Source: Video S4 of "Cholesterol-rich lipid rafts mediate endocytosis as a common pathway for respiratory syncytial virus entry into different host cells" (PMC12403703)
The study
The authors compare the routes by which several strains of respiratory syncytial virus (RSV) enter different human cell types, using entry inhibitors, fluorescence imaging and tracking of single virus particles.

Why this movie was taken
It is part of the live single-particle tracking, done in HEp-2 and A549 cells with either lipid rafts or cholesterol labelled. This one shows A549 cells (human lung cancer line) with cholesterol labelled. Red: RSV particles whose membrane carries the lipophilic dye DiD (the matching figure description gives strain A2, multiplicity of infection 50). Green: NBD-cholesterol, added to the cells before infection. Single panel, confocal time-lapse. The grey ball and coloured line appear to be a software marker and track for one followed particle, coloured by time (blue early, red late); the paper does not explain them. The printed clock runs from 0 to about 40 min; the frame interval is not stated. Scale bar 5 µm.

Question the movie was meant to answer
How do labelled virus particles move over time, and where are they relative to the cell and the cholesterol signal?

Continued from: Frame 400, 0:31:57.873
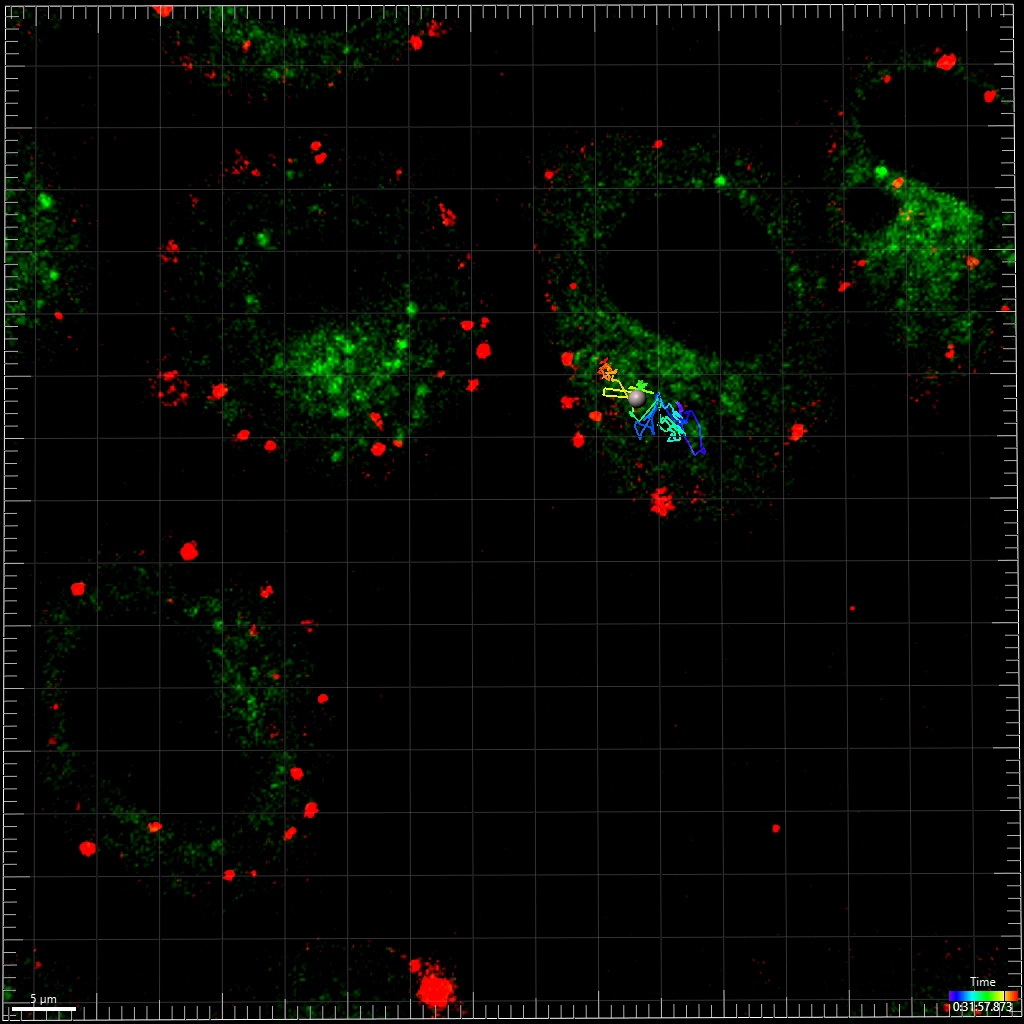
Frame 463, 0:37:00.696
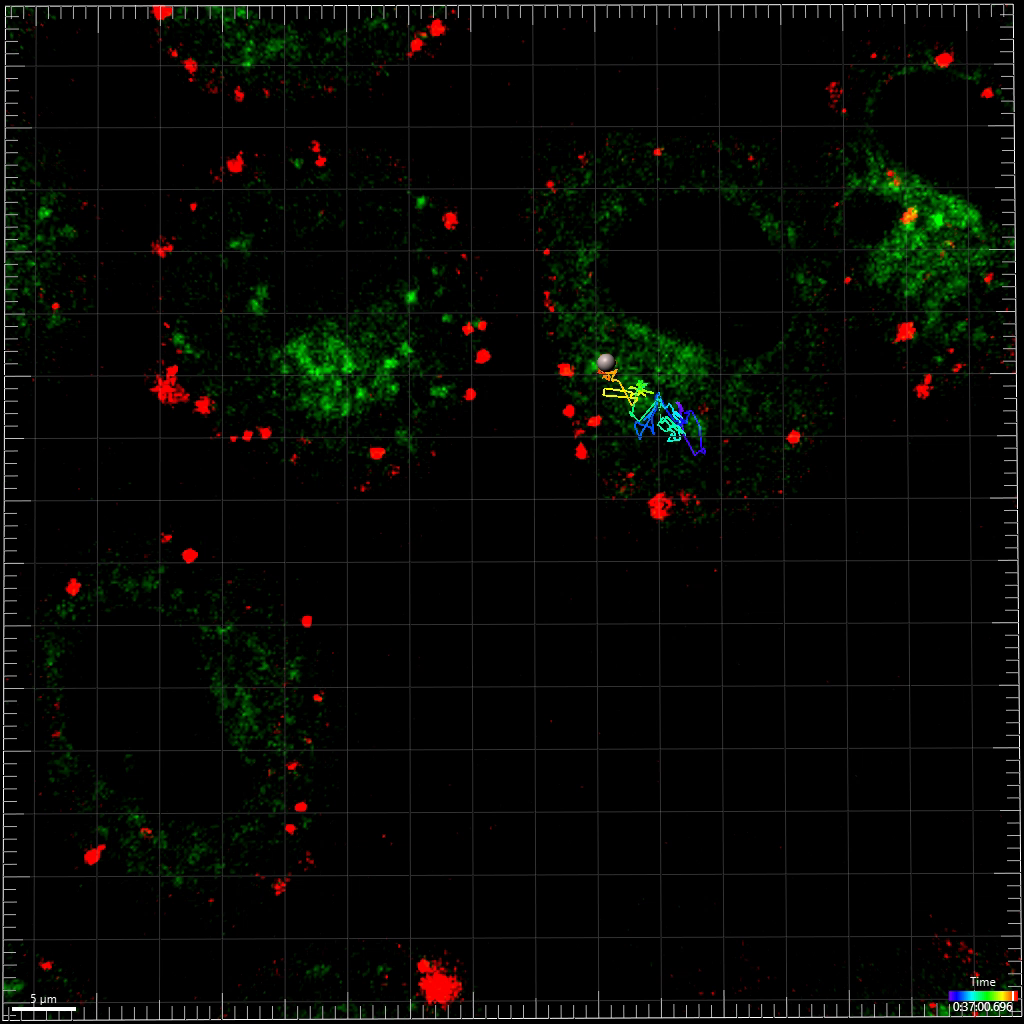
The track moves toward the lateral margin along the edge of the juxtanuclear pool, but probably because it passes to a different virus body rather than because one particle was carried the whole way. Just after 32 minutes a DiD-bright body about 2 µm across appears near that margin while the marker, when detected, still sits at the pool's edge. The body shifts inward toward the pool, and at about 33 minutes the marker jumps 2 µm onto it; a small DiD spot remains where the marker had been, perhaps the original particle. The large body moves about 3–4 µm in roughly a minute, fast enough for motor transport although drift above the cell is not excluded, then stays within about 1 µm. It may or may not be the body that faded earlier, so neither stable perinuclear capture nor release from it is shown.

In the neighbouring cell, the dimmed virus spot on the cholesterol-rich mass brightens while its partner breaks into faint specks. Both therefore remain associated there, probably shifting in and out of focus. Larger virus clusters also appear below the mass, by arrival or focus.

The rounded cell's ring of specks condenses into a more compact cluster again, supporting a focal explanation. Its opposite margin spots hardly move, so after 37 minutes much virus is still peripheral.

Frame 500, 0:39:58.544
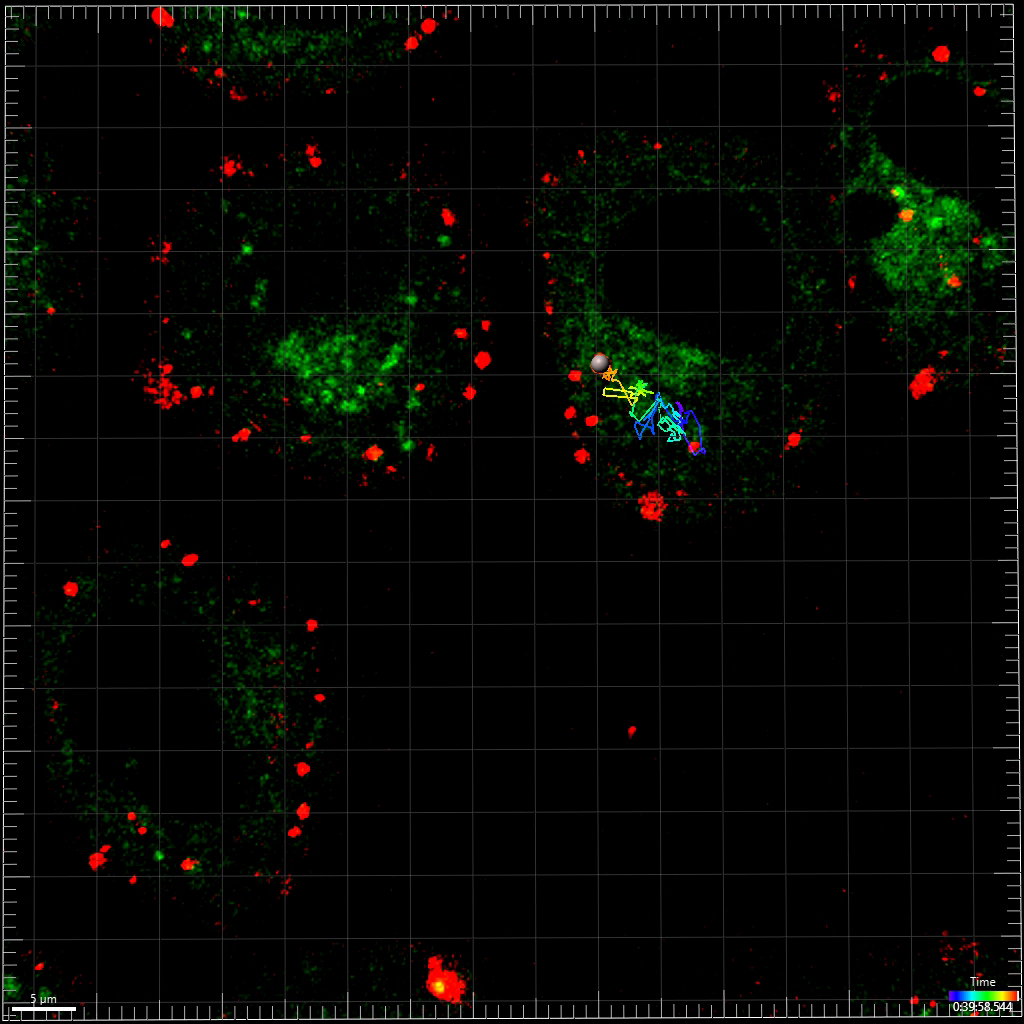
The cell ends the recording with its followed virus body beside the juxtanuclear cholesterol-rich pool, moving no more than about 1 µm over three minutes. It is probably confined or tethered there, for example in an endosome, though not necessarily retained for good.

In the neighbouring cell, one virus spot persists on the cholesterol-rich mass. The other flickers beside a newly bright cholesterol body and partly overlaps it by the end. A third spot appears on the mass and stays for about the last minute, by arrival or focus. Below the mass, the inner of two virus clusters flickers, moves about 1 µm toward the outer one and then disappears, just as the outer cluster nearly doubles in area and its centre shifts inward. The two probably join, either as aggregating virus or as compartments meeting, although the contact itself falls between images.

In the lower cell, a few virus spots now lie inside the margin below the nucleus, consistent with uptake but also with focus. Most virus remains peripheral at 40 minutes, and nothing here demonstrates fusion. The lowest cell's cluster gains a cholesterol overlap only over about the last half-minute, strongest at the end, too briefly to judge.

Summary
RSV must fuse its envelope with a host membrane, either at the surface or after uptake. In these A549 cells, DiD reports viral envelope lipid, while NBD-cholesterol labels mostly internal membrane, densest beside the nucleus, and round bodies. At 0:00, virus already sits on the cells, mainly at their margins.

The followed particle wanders up to about 4 µm from its start for about 17 minutes, with a fast out-and-back excursion before 3:36. At about 18 minutes the track reaches the edge of the juxtanuclear cholesterol pool in two abrupt 2 µm shifts and stays there. From about 27 minutes the track becomes unreliable: it visits a spot that was already present, then at about 33 minutes jumps onto a larger virus body arriving from the lateral margin, and a small spot stays behind. The end point 7 µm from the start is therefore probably not one particle's journey. Early pauses and steps fit an endosome intermittently pulled by motors, but confined diffusion is not excluded.

In the neighbouring cell, two virus spots stay on the cholesterol-rich mass, with intermittent dimming. Elsewhere virus remains mostly peripheral, with passing cholesterol contacts. NBD-cholesterol fades steadily in every cell, probably through bleaching or efflux. Fusion is not demonstrated; in other work on human cell lines it came on average about 50 minutes after uptake (PMC3623752), later than this recording would mostly capture.

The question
The movie answers partly. Virus particles mostly make short, confined movements near cell margins, without mass movement inward. Larger moves occur too: a cluster slides several µm round the rounded cell before 14 minutes, and a large body crosses 3–4 µm in about a minute at 33 minutes. The followed track lies in cytoplasm at 0:00 and 6:38 and at the edge of the juxtanuclear pool by 21:47, bordering it more than clearly overlapping it; later positions probably belong to another body. Lasting overlap is best seen in the neighbouring cell (0:00, 6:38, 21:47, 39:58), but contacts at margins are usually brief. NBD-cholesterol also collects in lipid droplets and does not enter ordered membrane as cholesterol does (PMC4398402), so overlap does not by itself mean raft contact. One optical view cannot separate internal virus from virus above or below the cell. Without inhibitors or compartment markers, entry route, cholesterol dependence and fusion remain unresolved.

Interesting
First, the area of DiD signal rises steadily, about threefold by 39:58, while spots become larger and more numerous. The paper's HEp-2 cholesterol movie shows a similar rise. Continued binding, clustering, focus or DiD dequenching through lipid mixing could explain this. The change is clear but its cause is uncertain. Washing off unbound virus, z-stacks and a fusion inhibitor would separate these causes.

Second, virus persists on the neighbouring cell's cholesterol-rich mass while distinct cholesterol bodies there come and go. The virus may be held in a sorting or recycling compartment. Persistence is fairly certain, identity is not. Rab5, Rab7 and Rab11 markers, with three-dimensional tracking, would test it.

Third, NBD-cholesterol fades at different rates: the lower cell keeps under a tenth of its starting signal by 39:58, the neighbouring cell nearly a third. Sterol export or esterification may differ between cells, but starting brightness, display threshold and thickness would also produce this, and the juxtanuclear pools of the rounded and followed cells keep about a quarter, close to the neighbouring cell's. Confidence is low. Uninfected controls, bleaching correction and lipid-droplet markers across many cells would test it.

